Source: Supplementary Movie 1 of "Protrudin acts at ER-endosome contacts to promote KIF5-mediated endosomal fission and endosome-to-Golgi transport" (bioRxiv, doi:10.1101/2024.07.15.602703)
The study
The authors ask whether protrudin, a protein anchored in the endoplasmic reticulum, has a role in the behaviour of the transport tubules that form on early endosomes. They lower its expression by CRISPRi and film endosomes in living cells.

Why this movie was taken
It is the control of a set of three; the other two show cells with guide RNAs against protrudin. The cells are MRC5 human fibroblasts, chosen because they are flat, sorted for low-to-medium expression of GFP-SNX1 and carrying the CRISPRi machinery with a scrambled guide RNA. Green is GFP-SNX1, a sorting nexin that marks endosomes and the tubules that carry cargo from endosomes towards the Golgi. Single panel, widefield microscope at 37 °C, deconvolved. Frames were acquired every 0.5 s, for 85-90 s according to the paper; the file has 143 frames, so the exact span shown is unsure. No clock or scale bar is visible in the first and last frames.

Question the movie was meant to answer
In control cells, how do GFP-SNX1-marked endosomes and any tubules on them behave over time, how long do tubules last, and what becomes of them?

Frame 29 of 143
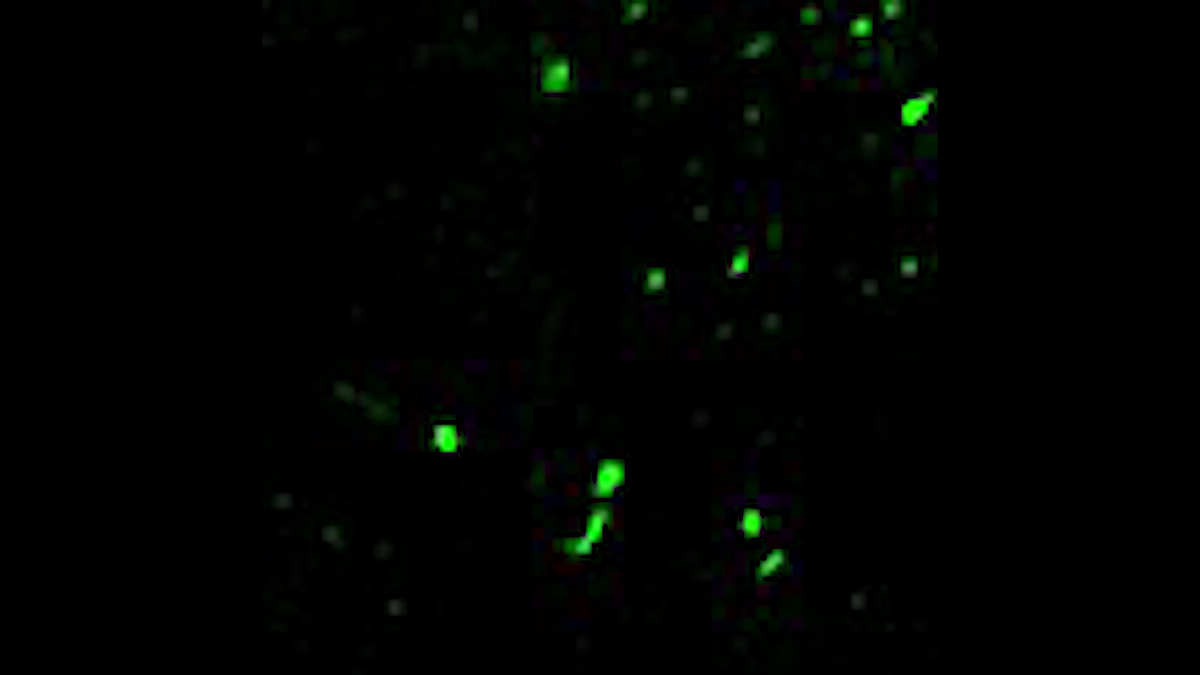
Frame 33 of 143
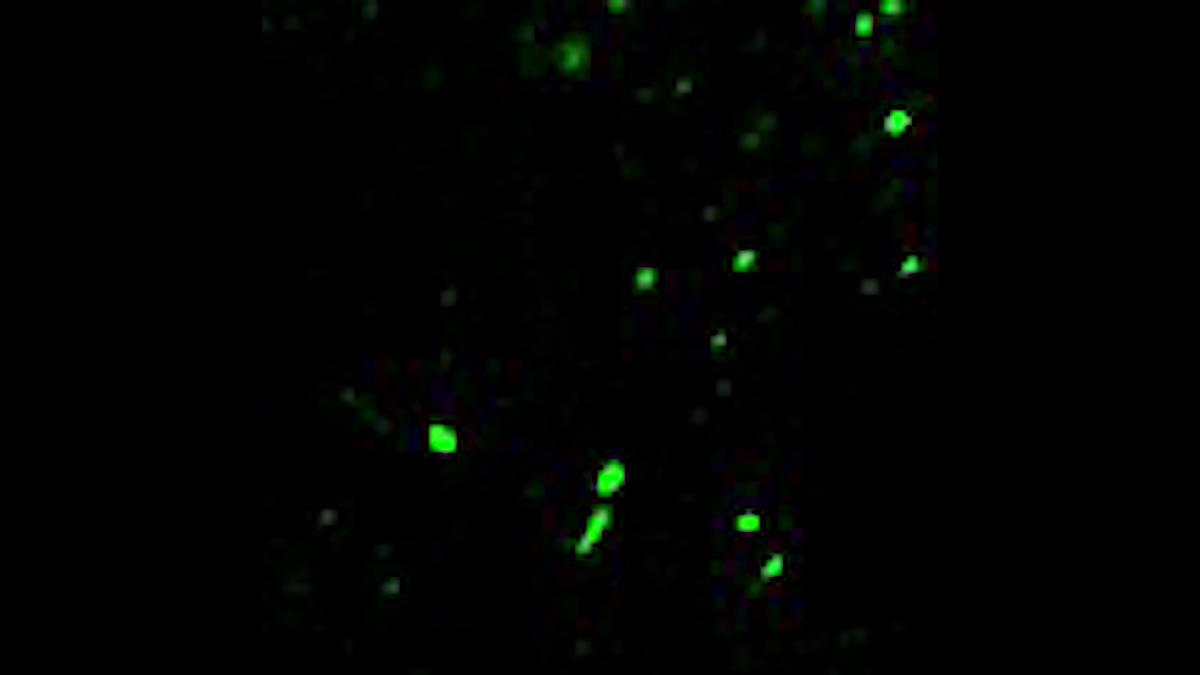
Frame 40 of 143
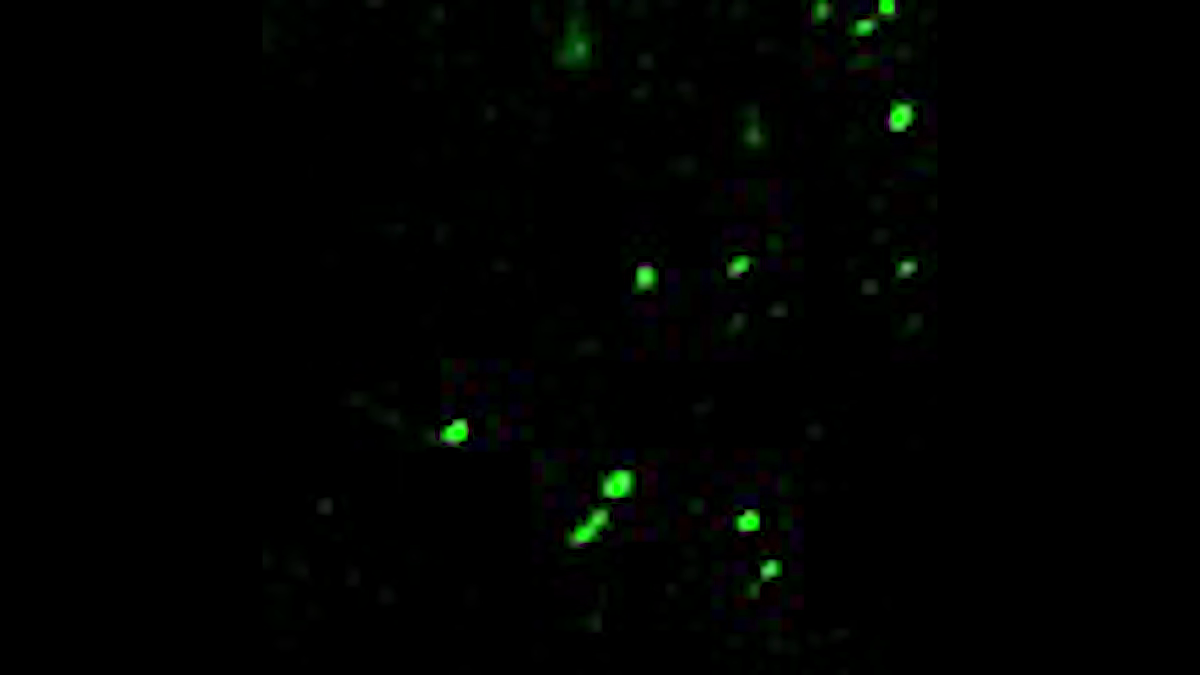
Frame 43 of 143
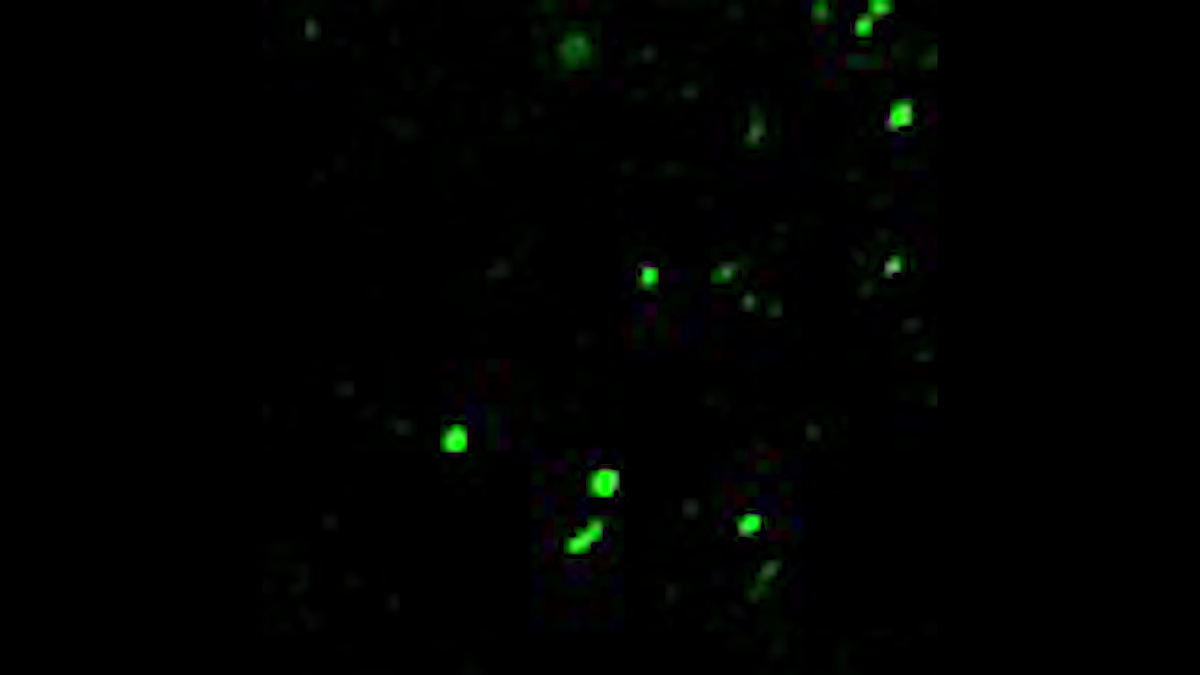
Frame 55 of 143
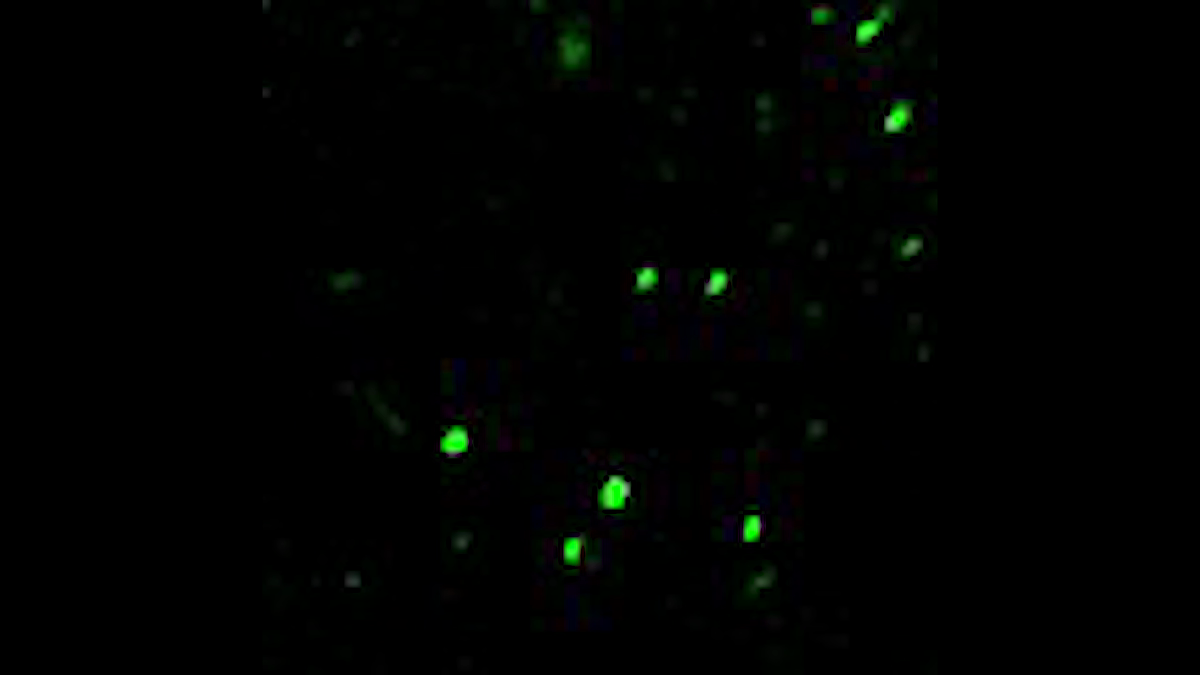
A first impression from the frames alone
An endosome relocates by catching up with the tip of its own tubule. Frames: the first SNX1-coated arm withdraws to a compact body next to the large neighbour (about frame 37). A new arm extends back along nearly the same line by frame 40 and stays long to about frame 49. Its rear then closes up, and by frames 53-55 the compact body lies where the leading tip was, more than one body diameter away. Established: SNX1 tubules are usually described as breaking or collapsing back into the parent. Inference: a collapsing tubule can also pull the parent forward, so tubulation could move an endosome as well as sort cargo. Opposing motors on one track would explain both directions. Uneven tilt or SNX1 redistribution along a fixed membrane could look similar.

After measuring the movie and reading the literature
Endosome spot shifts; tubule pulling not shown
In one endosome, seen once clearly, a bright spot stretches and then shortens at its rear, ending about 0.9 micrometres away, but no marker shows where the endosome body is, and the leading end is already the brighter and wider one while much of the rear is still closing, so the film does not show a tubule pulling its parent.

What could not be tested comes first: one SNX1 colour in one plane gives no endosome body, lumen, microtubule or depth. The cause of this movement stays open.

What is seen, in one object. The small object below the large lower endosome is compact at frame 37, stretches away from the neighbour, and is compact again by 52-55, 37 pixels further along the arm, about 0.85 µm by Fig 2D's scale bar. The leading end moves first, from 49 to 78 pixels by frame 42; the rear closes later, reaching 60 by frame 55. The order holds at 4 of 4 thresholds and reference spots do not share the shift. The reader saw a real event.

Does a tubule pull its parent? That needs a parent at the rear. In a control, an endosome in the same film whose tubule later breaks, the parent end is brighter and wider in 17 of 17 frames. Here the rear is brighter in only 4 of 14 and wider in 3 of 14. Evidence is mixed at frames 38-44, where the rear is brighter in 4 of 7, so an early rear body is not excluded. From 45 to 51 the leading end is brighter and wider in 7 of 7, while the rear still has about 16 pixels to close. A body that went ahead and reeled in a tail fits as well; so would membrane gathering at a collapsing tip.

The object also moved 20 pixels towards the neighbour just before, and after frame 60 it becomes a dim U over nearly the whole range. This suggests to-and-fro stretching, with tilt or redistribution as the main rival. The lower signal in the compact states does not support tilt: the ratio of 0.62 is ordinary among 23 episodes (median 0.68). Against pure redistribution, each site is at background while the other is bright.

Verdict: flexible tubular endosome stretching and contracting 55%, tilt or redistribution 27%, parent pulled by its tubule 15%, neighbour's tubule 3%.

Elsewhere: 0 of 3 other movies repeat it. Of 17 episodes there, one reached 20 pixels, and it is two endosomes meeting. All 3 such shifts in the main film, of 6 episodes, belong to this object.

In print: the paper counts collapse only back into the parent, and Fig 2D leaves this object unmarked. Two-way movement of SNX-coated endosomes is known (PMC2714578); a rear end catching up is described for mitochondria. What remains is one detailed example. Fig 2D's stills seem to fit 0.28 s per frame rather than 0.5 s (by eye), so durations are uncertain almost twofold.

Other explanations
1. Tilt, focus change or SNX1 redistribution along a persistent curved membrane (about 27%).
FOR: dim haze before the object (frames 1-14, means 15 and 24 in the two masks; background 95th percentile 13, so the first barely exceeds it); two-limbed form at 22-26; dim U over both places after 62.
AGAINST: at 36-37 the far site is at background (9) and at 53-57 so is the near site (6); edges move progressively; most other spots keep their focus. The 0.62 signal ratio does not favour this rival, since 7 of 23 episodes are as low.

2. The reader's reading: a collapsing tubule pulls its parent to the tip (about 15%).
FOR: the spot goes from 0.13 to 0.84 of the arm, at the tip. Rear brighter in 4 of 7 frames at 38-44, so a parent at the rear early on is not excluded.
AGAINST: rear end not consistently brighter or wider, unlike the control parent (4 of 14 against 17 of 17); in 45-51 the leading end is brighter and wider in 7 of 7, while the rear still has to go from about 44 to 60 px. A body moving first and reeling in its tail fits as well, though membrane piling up at the tip of a collapsing tubule could also look like this.

3. A tubule of the large neighbour, or a merger with it (about 3%): they touch in projection at some frames (66-72), but a dark gap lies between them at 36-55.

4. Drift or codec artefact: does not account for a 37 px shift.

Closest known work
Nearest opened: PMC2714578 (passages): live SNX6-positive endosomes move short and long distances both ways, with fission and fusion, linked to dynein through SNX5/6. Same: two-way moves of SNX-BAR endosomes. Left as new: one stretch-then-rear-closure event in detail, not a mechanism.
PMC6013701 (opened, passages): rod-shaped mitochondria shorten in retrograde runs because the rear end moves faster than the leading end. Same geometry; different organelle, no tubule.
PMC4021352 (opened, passages): opposing motors set shape and motility of ER-to-Golgi carriers; its abstract cites the same for endosomes.
PMC9845747 (opened, passages): review of two-way endosome motility and tug-of-war; no collapse-to-tip in the passages read.
PMC10662051 (abstract only): reconstituted vesicles with dynein and kinesin-3 reverse without regulators.
Searches for tip catching-up found no direct report in the open PMC set.

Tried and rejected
- Withdrawn from my first report: the 40% lower signal when compact as a hint of tilt. It is ordinary (0.62 against a median of 0.68).
- Withdrawn: 'brightest at the leading end by frames 42-43'. The ends are mixed to frame 44 and consistent only from 45.
- Withdrawn: 'same width throughout'; in 45-51 the leading third is wider.
- A second control, Movie 3 frames 14-29, was uninformative because the chosen axis was not that object's long axis.
- Drift. Whole-frame phase correlation not used, as independent movement dominates.
- Extrapolating the clipped peak: fits from about 160 to 540, too variable to settle signal conservation.
- Automatic search: first version bridged compact frames 36-37 and missed the event; the corrected one found it. Its Movie 3 hit was a dim neighbour merging; the Movie 4 hit was two endosomes. With 23 episodes, some repeats on one object, it gives no rate.
- Kymograph rear positions from frame 47 in a check include the neighbour; segmented edges used instead.

